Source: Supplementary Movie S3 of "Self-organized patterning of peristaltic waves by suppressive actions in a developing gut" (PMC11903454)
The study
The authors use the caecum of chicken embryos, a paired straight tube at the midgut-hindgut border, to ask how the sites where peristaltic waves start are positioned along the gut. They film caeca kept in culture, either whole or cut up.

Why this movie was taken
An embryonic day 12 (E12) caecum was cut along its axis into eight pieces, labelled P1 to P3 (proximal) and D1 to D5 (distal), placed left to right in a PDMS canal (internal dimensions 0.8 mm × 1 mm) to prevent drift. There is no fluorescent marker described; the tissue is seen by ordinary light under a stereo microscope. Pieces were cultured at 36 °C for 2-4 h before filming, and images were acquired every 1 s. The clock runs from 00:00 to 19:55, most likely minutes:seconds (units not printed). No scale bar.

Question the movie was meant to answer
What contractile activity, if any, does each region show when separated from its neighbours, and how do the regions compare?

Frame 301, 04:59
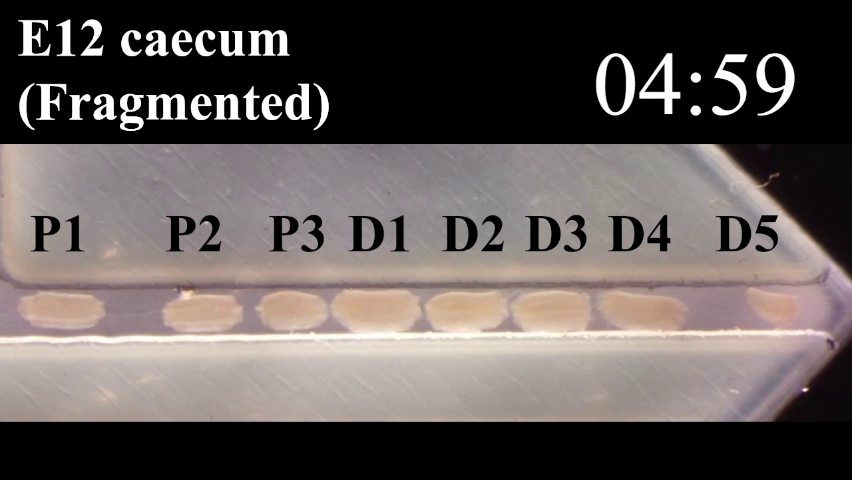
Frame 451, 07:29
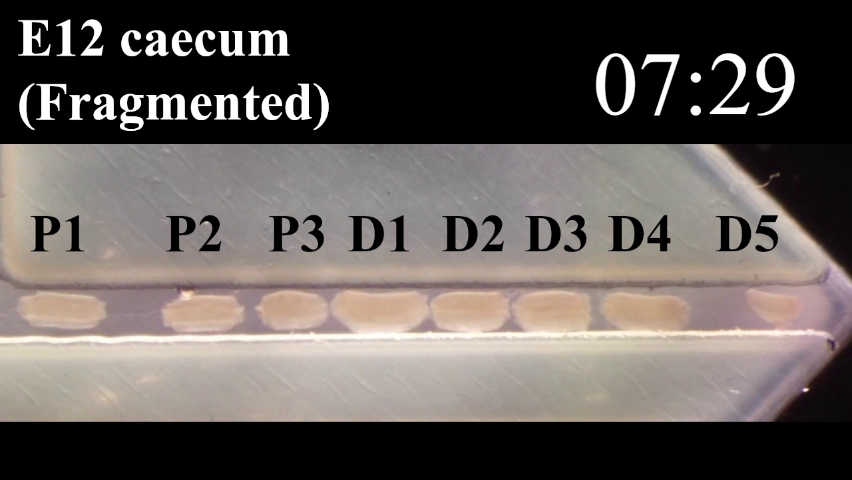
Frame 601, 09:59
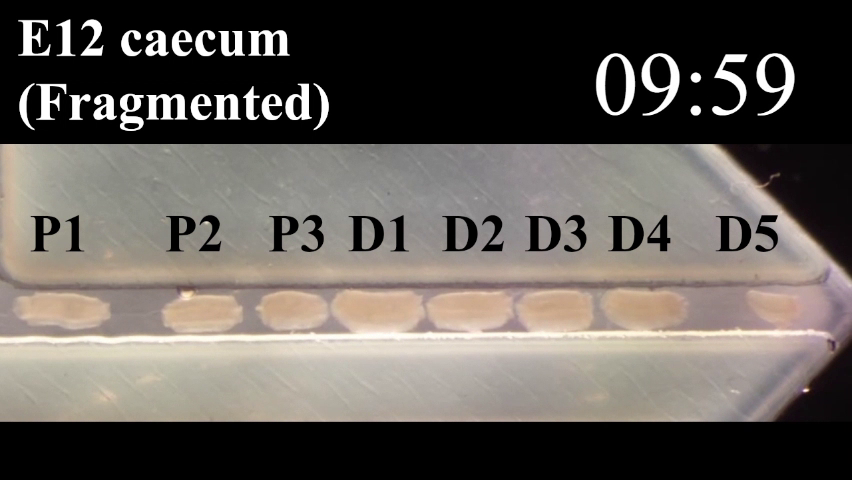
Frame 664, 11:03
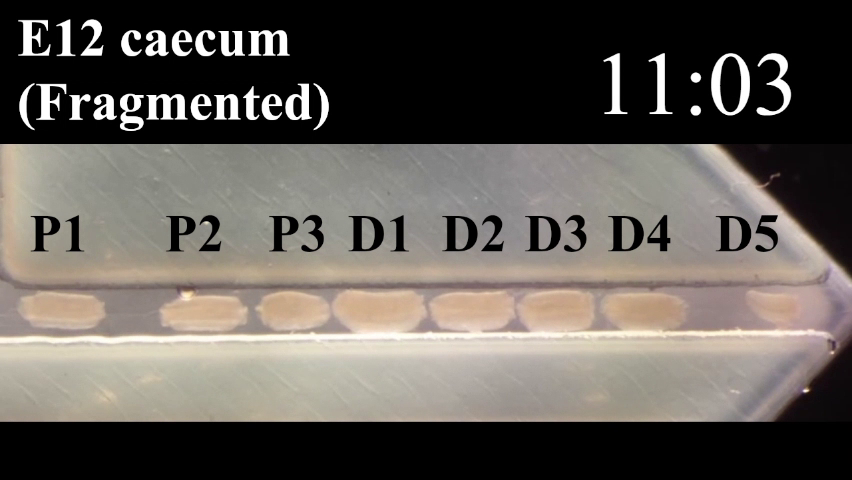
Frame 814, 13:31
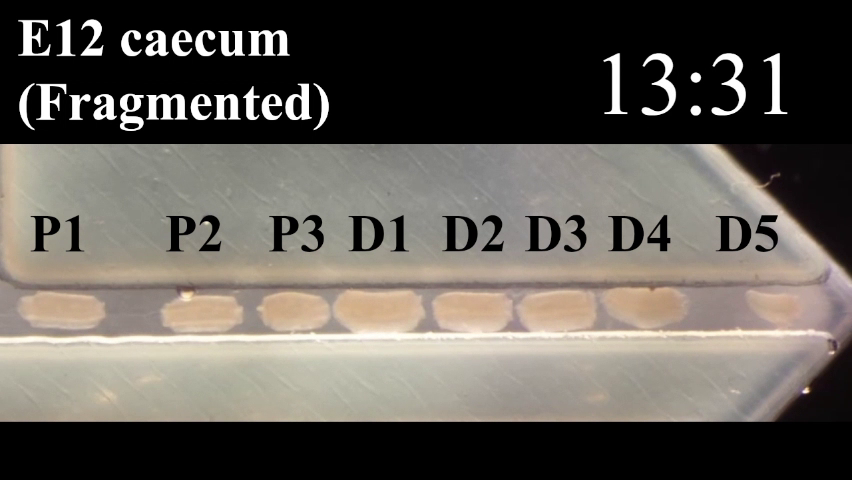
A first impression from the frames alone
The leading site in P1 switches sides and back again, with a longer interval at each switch. P1's squeezes start near the distal cut end until 05:11, nearer the proximal end from 05:59 to 10:33, and distally again from 11:17. The two switching intervals (05:11 to 05:59, about 48 s; 10:33 to 11:17, about 44 s) are on the long side for this piece, whose mean before 12:35 is about 40 s. One explanation is that the leading site failed or slowed and a slower site escaped. Other intervals of up to 50 s occur without a switch, so this is only suggestive.

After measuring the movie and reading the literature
A gut piece's beat changes ends, repeatedly
In one cut piece of embryonic chick caecum the squeezes start now from one end, now from the other and sometimes from both, changing leader four times in 31 beats, and these changes do not all come after a longer rest.

The single P1 piece filmed here does change the end from which its squeezes start. Measuring width along the piece, the first eight beats travel from the distal to the proximal cut end in about 7-8 s; at 351 s the direction is reversed; from 671 s the last 15 of 15 beats are again distal to proximal. Raw frames show it plainly.

The window in between is more mixed than the first reader saw. Of its 8 beats, 6 are led proximally and 2 (480, 521 s) distally, and in 3 both ends squeeze before the middle. The lead changes four times, not two. This sequence was the same in 9 of 9 choices of threshold and end position, although two beats rest on leads of 1.5-3.0 s at 2 s sampling.

The claim that each switch carries a longer interval does not hold as a rule. First-onset intervals at the changes are 52.0, 46.9, 34.5 and 41.6 s, against 39.5 ± 4.4 s otherwise. Pooled, they are longer than chance (p = 0.014), but one is short. Part of each is the previous wave's travel to the new leader. Measured at that end, the waits are 44.4, 45.4, 30.6 and 36.5 s, mean 39.2 s. With four events this shows that no extra delay is needed on average, no more.

Failure or slowing of the old site is possible in 2 of 4 changes: when the new leader began, the distal end had waited 51.9 s at beat 9, and the proximal end 47.0 s at beat 12, each beyond its longest wait before a beat it led. In the other two the old site was within its usual range, and at beat 14 the new site was early. A race between two end sites of nearly equal rate, each reset by the other's wave, covers all four, but is inferred. Resetting was not tested in P1; the paper's test is in P2 and shows an incomplete delay (30.75 s of 40 s, Fig. 2E). Random firing after a refractory time fits too, and cutting may have made the end sites.

P2 and D4 also change origin in this movie, and about one wave in nine enters P1 distally in the intact E12 caecum. No other movie shows an isolated P1.

The paper counts beats per fragment and does not describe where they start. Shifting origins and annihilating waves are known in chick gut, and reversals in mouse gut. This is a new case of a known kind.

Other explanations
1. Old leading site fails or slows, the other escapes (reader's view): about 30% as a general account. FOR: at 2 of 4 changes the old leader was already overdue when the new one began: beat 9, distal unactivated for 51.9 s (longest wait before a distal-led beat 48.1 s); beat 12, proximal for 47.0 s (longest before a proximal-led beat 44.4 s) (from a check onsets). AGAINST: 2 of 4 (beat 14, 34.5 s; beat 17, 41.7 s) were within the old leader's usual range, and at beat 14 the new leader was early. A race with jitter includes such late beats, so this rival overlaps with the best explanation. 
2. Random firing after a refractory time, the longest-rested site favoured: about 35%, overlapping; not separable here.
3. Rolling, drift or lighting: under 3%.
4. Drive from neighbours: under 5%, judged from the visible gap and P2's different beat times (26 against 31 beats); no formal coupling test was run.
5. Cutting created the end sites: about 20%; untested.

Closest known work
Nearest: PMC9465477 (opened), Chevalier's simulation of chick gut: random firing plus refractory period, preferred sites that persist, drift and disappear, colliding waves annihilate. Left as new: a measured beat-by-beat change of leader between the two ends of one isolated E12 caecal piece, in 1 piece.
PMC5319669 (opened by passages): E5-E9 chick kymographs with nucleation and annihilation; differs in age and whole regions.
PMC8874353 (opened by passages): map of wave origins in chick gut to E12; differs: positions along the whole gut, not switching in a fragment.
PMC4740389 (opened by passages): mouse intestine and coupled-oscillator model with zigzag reversals of wave direction; same kind of event, adult mouse, gap junctions blocked.
PMC7770336 (abstract only): leading pacemaker shifts in the heart.

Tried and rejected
A longer pause at every change: rejected as a rule (1 of 4 is short; mean excess vanishes at the newly leading end), although pooled first-onset intervals are longer (p = 0.014). Stable proximal leader from 05:59 to 10:33: rejected (2 of 8 beats distal; 9 of 9 variants). The piece-third motion centroid disagreed in size with width lags and gave spurious signs in P2's close double beats; not relied on. P2's changes at 608 and 658 s rest on brightness and frames. The proximal tip (x = 32-37) gave an outlier at beat 3. Upper edge alone unreliable in beats 2-6.

